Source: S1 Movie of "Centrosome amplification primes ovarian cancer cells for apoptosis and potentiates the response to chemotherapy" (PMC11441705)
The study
The authors use OVCAR8, a human epithelial ovarian cancer cell line in which doxycycline can induce PLK4 overexpression to produce extra centrosomes. They film single cells and their descendants with or without chemotherapy (Carboplatin, Paclitaxel) and score how each cell divides and what becomes of it.

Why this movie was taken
It gives reference examples for two categories used in the scoring, printed on the panels as "Death in Interphase" (left) and "Death in Mitosis" (right). Brightfield is gray; H2B-RFP, a histone label showing chromatin, is yellow. The caption does not state the drug treatment or whether PLK4 was induced. A white outline is drawn in the left panel in the first frame; the caption does not explain it. The long-term imaging used a 20× spinning disk microscope, with one brightfield slice and a 10-slice H2B-RFP stack every 10 min. The printed clock runs from -200 to 100 min; what time zero marks is not stated. Scale bar 20 µm.

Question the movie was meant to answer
How do cell shape and chromatin change over time in each panel, and how do the two examples differ?

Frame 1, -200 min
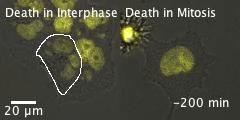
These are OVCAR8 ovarian cancer cells whose H2B-RFP sits in nucleosomes, so the label reports both where the DNA is and how tightly it is packed. In interphase, an adherent cell is spread flat and its chromatin is loose inside a nuclear envelope. At mitotic entry, chromosomes condense, the envelope breaks down and the cell rounds up, held there by the spindle checkpoint until its kinetochores attach. Apoptosis can strike in either state and also condenses chromatin, so the history before collapse is what separates the two categories. Both scenes match the study's recording of PLK4-overexpressing cells under combined chemotherapy.

Both focal cells now appear to be in interphase. The outlined cell, presumably the one to follow, is flat and holds several separate, dim, smooth-edged chromatin bodies. In the longer recording it probably descends from a mitosis about a day earlier whose chromosomes splayed in several directions, which would explain this multinucleated state; its neighbours have lobed nuclei too. In the mitosis panel, the spread cell has a single nucleus about 29 by 22 µm, roughly twice the area typical of untreated cells of this line, which suggests extra DNA. It is notched, with diffuse H2B and no resolved chromosomes. Beside it lies a corpse with compact, intense chromatin inside a radiating fringe: the longer recording shows that cell rounding into mitosis and blebbing without dividing about 200 min earlier.

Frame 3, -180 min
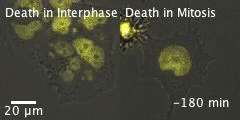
Both focal cells stay in interphase, and neither has started to die. In the outlined cell, the dim chromatin bodies remain separate, smooth-edged and no brighter, so each is probably still enclosed by its own envelope, with no sign of the compaction expected in apoptosis. The lobed nucleus next to it has dark holes in its H2B, most likely nucleoli. These disassemble at mitotic entry, so that neighbour is in interphase too.

In the mitosis panel, the large nucleus changes shape: its notch deepens and sets off a small lobe. Cytoskeletal forces on a soft or irregular lamina could do this, though rotation of a lobed nucleus would look similar. Its H2B is mottled but not clearly condensed, and the cell is still spread, so there is no convincing prophase yet. The corpse beside it keeps its dense chromatin and fringe unchanged, as expected of a cell that is no longer regulating its chromatin.

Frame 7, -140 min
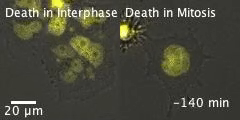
Both focal cells remain in interphase, with no sign of death. In the outlined cell, at least two of the dim chromatin bodies, including the largest, show a dark, round hole in their H2B, probably a nucleolus. That supports reading them as working nuclei with intact envelopes and some rDNA-bearing chromosomes, not apoptotic fragments, which would be smooth and intensely compact. They shift slightly against one another but neither fuse nor brighten.

The single nucleus in the mitosis panel keeps remodelling: its notch persists, becomes a cleft by -150 min, then largely closes, leaving a rounder, slightly narrower profile. Rounding can precede mitotic entry, but nuclear rotation could also hide the notch. H2B shows no resolved chromosomes and the cell stays spread, so prophase is unproven.

At the upper edge of the interphase panel, a neighbour with a lobed interphase nucleus dies between -150 and -140 min. Its chromatin collapses into an intense clump beside a patch of blebs, seen whole only in the uncropped recording. It never rounds into a smooth sphere, so this is another interphase death rather than mitotic condensation. The corpse in the other panel is unchanged.

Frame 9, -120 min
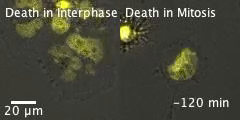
The large cell in the mitosis panel is probably now entering mitosis. Its H2B gathers into brighter patches by -130 min. By -120 min the nucleus has lost its rounded outline, becoming angular with coarse bright tracts and dark gaps, while the cell margin appears drawn in toward the chromatin. Together these changes fit chromosome condensation, with the envelope failing and adhesions loosening as the cell starts to round. In other cells, dynein on microtubules from the centrosomes pulls on and tears the envelope at this stage, which could explain the sudden distortion, but neither envelope nor spindle is labelled here. Apoptosis is less likely, because the chromatin has not collapsed into smooth, intense balls and the cell is not blebbing.

The multinucleated cell stays flat, its chromatin bodies dim and separate. Their nucleolar holes are harder to see, but without brightening or rounding this probably reflects focus or small movements rather than mitotic entry.

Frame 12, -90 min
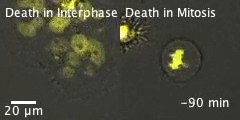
The large cell is now in mitosis, which confirms the earlier reading. By -110 min it has rounded to a smooth sphere and its H2B has compacted into a dense, jagged mass clear of the cell edge. Rounding within one 10 min interval fits Cdk1-driven loss of adhesion plus cortical tension and osmotic pressure. The sphere is about 33 µm across, against roughly 23 to 27 µm for a few untreated mitotic cells of this line. Its volume is therefore about twice normal, again suggesting extra DNA.

The chromosomes have not settled into a clean metaphase plate. The mass is oblique, then broad with an arm projecting from it, then by -90 min an upright bar with side projections. A rotating or tilting spindle could explain the turning, while the projections are probably unaligned chromosomes or a multipolar arrangement; spindle poles are unlabelled. There is no anaphase, and the unblebbed margin argues against death so far.

The multinucleated cell stays flat and dim. Dark holes are clearer again in some chromatin bodies, supporting focus or movement, rather than nucleolar loss, as the cause of their fading.

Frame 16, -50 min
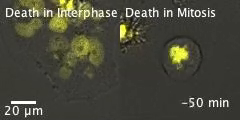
The large mitotic cell is still held before anaphase, at least 60 min after it rounded. Its H2B stays in one dense mass that never separates into two sets, so the spindle checkpoint is probably still blocking APC/C, the ligase that triggers sister separation. The delay alone is not yet clearly abnormal for a cell this large.

The chromosomes keep reorienting: a broad, ring-like mass with a darker centre at -80 min, a compact bar at -70, then a broad, lobed mass by -50. A plate turning from face-on to edge-on and back would explain this, supporting a tumbling spindle, although a multipolar spindle remains possible. At -50 min a faint strand extends from the mass, possibly unaligned chromosomes, and the mass sits off-centre. The margin is smooth and unblebbed, so death has not visibly begun.

The multinucleated cell stays spread, with dim, separate chromatin bodies and nucleolar holes in the larger ones. It remains in interphase, with no sign of mitotic entry or apoptosis.

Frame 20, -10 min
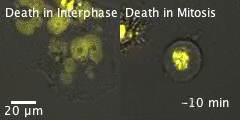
The large mitotic cell is still arrested, now about 100 min after rounding. That is longer than the study's dividing reference cells, which reach anaphase about 30 to 90 min after condensing, so the delay now looks abnormal. Its chromosomes look less well aligned. An oblique H2B bar at -40 min has faint material on one side. By -30 and -20 min, faint chromatin lies on both sides, with a brighter clump at one end at -20. These are probably chromosomes off the plate, which would keep the spindle checkpoint active. A multipolar or unstable spindle fits better than simple tumbling of an intact plate. By -10 min the mass is blocky and granular with dark gaps, not split into two sets, so this is not anaphase. It could be a tilted plate or partly scattered chromosomes. The margin remains smooth and the cell is no smaller than when it rounded, so it has not visibly begun to die.

The multinucleated cell is still in interphase, its chromatin bodies dim. The two smaller ones shift until they lie end to end, and the middle one still shows a nucleolar hole; the sharpest holes belong to the bilobed nucleus of the neighbour beside it. The cell's free margin looks more wrinkled by -10 min, possibly ruffling or early loss of adhesion, but the cell has not retracted.

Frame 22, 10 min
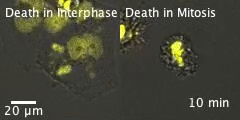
The large cell dies in mitosis. Between -10 and 0 min its smooth sphere breaks into a ragged cluster of blebs, about 110 min after rounding and with no anaphase or nuclear reformation. Its H2B becomes a dense, nearly uniform bar, then a lumpy, irregular mass by 10 min. This fits apoptosis, with caspases probably freeing actomyosin to bleb the cortex. In other cells, Mcl-1 decay during arrest sets a timer for death, but taxol-arrested RKO cells take about 13 h (PMC4868679). After less than 2 h, a cell already primed by DNA damage or earlier faulty mitoses seems as likely.

The multinucleated cell also begins to die, still flat and without rounding. All its chromatin collapses, not just the smallest pieces. Its largest body, which held nucleolar holes, is a compact, bright rod by 0 min. The two smaller bodies by then blur into one smooth, hole-free mass, which condenses by 10 min. This nuclear collapse within 20 min, with no chromosome stage, fits apoptotic condensation; loss of the envelopes could let the smaller bodies merge, though overlap would look similar. The cell's free edge straightens into a sharp line, probably as the cortex tightens, but the cell has not yet retracted. The bilobed nucleus next to it keeps its dim H2B and nucleolar holes, so that neighbour is unaffected.

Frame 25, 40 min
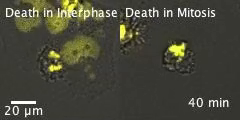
The interphase cell now passes from nuclear collapse to whole-cell collapse, without a rounded mitotic stage. Its condensed chromatin masses become brighter and more jagged by 30 min, while its free margin is still spread. Between 30 and 40 min the cytoplasm pulls in and forms a compact, blebbed body about 27 µm across. Chromatin collapse about 30 to 40 min before retraction fits apoptosis, with caspase-activated nucleases and chromatin condensers probably acting first and actomyosin contraction following.

The large bilobed nucleus with nucleolar holes stays dim and intact outside the blebbing body, as do the faint bodies below it. Both lie in cytoplasm that stays spread, so they belong to an overlapping, living neighbour, and the dying cell has withdrawn from over or under it.

The cell that died in mitosis continues to break down. Its blebbed body shrinks, mostly by 20 to 30 min, and its chromatin contracts by about a quarter, from an elongated mass into an irregular clump near one edge. No daughter nuclei form.

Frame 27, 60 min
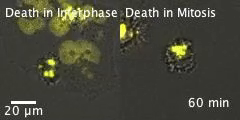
The interphase cell is now in late apoptosis: its blebbed body tightens, mostly by 50 min, and its chromatin consolidates. The jagged H2B masses become smoother, with one nearly round ball and a two-lobed clump by 60 min, while a small, fainter fragment lies near the opposite edge. This fits pyknosis followed by nuclear fragmentation, probably through continued caspase-driven condensation and cleavage of the lamina. The paired masses could mimic anaphase, but they arose from separate bodies that collapsed while the cell was still flat.

The shrinking body also draws away from the large bilobed nucleus, opening a gap. That nucleus keeps its dim H2B and nucleolar holes, and the faint bodies stay below it within spread cytoplasm, strengthening their assignment to a living neighbour, perhaps as its micronuclei.

The mitotic-death cell changes less. Its size holds steady, its blebs look finer, and its chromatin remains one lumpy, off-centre clump, probably derived from the already condensed chromosome mass.

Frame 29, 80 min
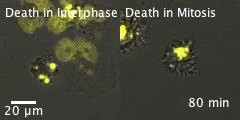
Both cells are past the point of rescue and are now being dismantled. In the interphase-death cell, the chromatin continues to fragment: the two-lobed H2B clump draws out into two linked balls, the upper mass rounds into a single smooth one, and the small faint fragment persists. Their smooth, rounded outlines fit pyknotic chromatin rather than chromosomes. The balls also move apart as the body stops tightening and becomes looser and more irregular, probably because the cytoskeleton is failing and blebs are separating into apoptotic bodies.

The mitotic-death cell also loosens. Its blebbed rim breaks up into a ragged, radiating fringe by 80 min, now much like that of the corpse beside it, which blebbed out of mitosis several hours earlier. The fringe thus seems to be a late form of the same collapse. Its chromatin, in contrast, stays in one knobbly clump of almost unchanged area.

The large bilobed nucleus beside the interphase-death cell keeps its dim H2B and nucleolar holes, so that neighbour still appears alive and in interphase.

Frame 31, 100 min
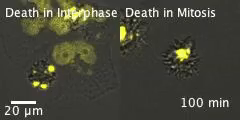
Both dead cells have reached the end stage, their remains loosening but not being cleared. In the interphase-death cell, the two linked chromatin balls separate by 100 min, leaving three dense H2B masses and two fainter specks scattered through a rounder, granular body. Membrane and cytoskeletal breakdown, perhaps secondary necrosis, would let the pieces drift, since no phagocyte is seen engulfing them. The mitotic-death cell's fringe becomes more evenly radial, while its chromatin stays in one clump with a small knob at one side.

The two corpses' cytoplasm now looks alike, so history separates them: one cell condensed several chromatin bodies while still flat, whereas the other rounded, held condensed chromosomes for about 110 min, then blebbed without anaphase. Time zero marks the first visible collapse in each: chromatin condensation in one and blebbing in the other. Both panels match one recording, offset by 20 min, so the clock was aligned to death onset.

The neighbour's bilobed nucleus changes shape slightly but keeps its nucleolar holes and dim H2B, so it still appears alive.

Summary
H2B-RFP shows whether chromatin is loose in interphase nuclei or condensed, and brightfield shows whether a cell is adherent, rounded or blebbing. Mitosis and apoptosis both condense chromatin, so the order of events identifies the death. Both scenes match the study's recording of PLK4-overexpressing cells under combined chemotherapy, shifted by 20 min so that each death falls at time zero.

The outlined cell stays flat with several separate, dim chromatin bodies, some holding nucleoli, so it is multinucleated. Its largest body condenses by 0 min and the two smaller ones, after blurring together, by 10 min. The cell collapses into a blebbed body between 30 and 40 min, and by 100 min its chromatin lies in scattered dense balls. A neighbour with a bilobed nucleus keeps its nucleolar holes and appears alive. Another neighbour dies from interphase around -150 to -140 min.

The other cell has one interphase nucleus about twice the usual area. It condenses its chromatin around -130 to -120 min and rounds by -110 min into a sphere about 33 µm across. It holds shifting, unseparated chromosomes for about 110 min, probably under spindle checkpoint arrest. It blebs by 0 min without anaphase, then shrinks around a single chromatin clump. The fringed cell beside it is a corpse that had blebbed out of mitosis before the movie starts. Both endings fit apoptosis, though caspase activity is not shown.

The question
The movie clearly answers the question for these two cells. In interphase death, dim chromatin bodies sit in a spread cell (-200 to -10 min), condense while it is still flat (0 to 10 min), and only then does the cell retract and bleb (30 to 40 min). In mitotic death, chromosomes condense and the cell rounds smoothly first (-120 to -110 min), stays rounded without anaphase (to -10 min), then blebs (0 min). The final corpses have similar cytoplasm (100 min), but interphase chromatin is in several balls and mitotic chromatin in one clump. The dying interphase cell overlaps a neighbour, but the chromatin that collapses lies within the white outline and the bilobed nucleus outside it survives. The treatment is known from the matching recording, but neither movie shows what triggered either death.

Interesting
1. The dying interphase cell's chromatin bodies condense at different times (0 to 10 min), and the largest goes first. That argues against the simple idea that the smallest, most fragile micronuclei are hit first by apoptotic nucleases. Confidence is good for the order, low for the cause. A nuclear-import reporter, a lamin B1 marker and a caspase-3 sensor would show whether envelope rupture precedes caspase activation in each body.

2. The mitotic cell is about twice normal volume, its chromosomes never hold a stable plate (-90 to -10 min), and it dies after only about 110 min. The study's dividing reference cells reach anaphase in about 30 to 90 min, so the delay is modest, and taxol-arrested RKO cells take about 13 h to die (PMC4868679). Extra DNA, extra centrosomes or drug-damaged microtubules could sustain the arrest, and prior damage could prime the death. Confidence is moderate. Labelled centrosomes and tubulin, a Bcl-2-family priming assay and an Mps1 inhibitor would test spindle geometry, priming and checkpoint dependence.

3. Chromatin scatters in the interphase corpse but stays in one clump in the mitotic corpse. Two other cells that died in mitosis nearby in the same recording also kept one main clump. The starting organization, several bodies versus one chromosome mass, may set this pattern. With so few cells, confidence is low. Scoring many deaths, including mononucleated interphase cells, would test it.

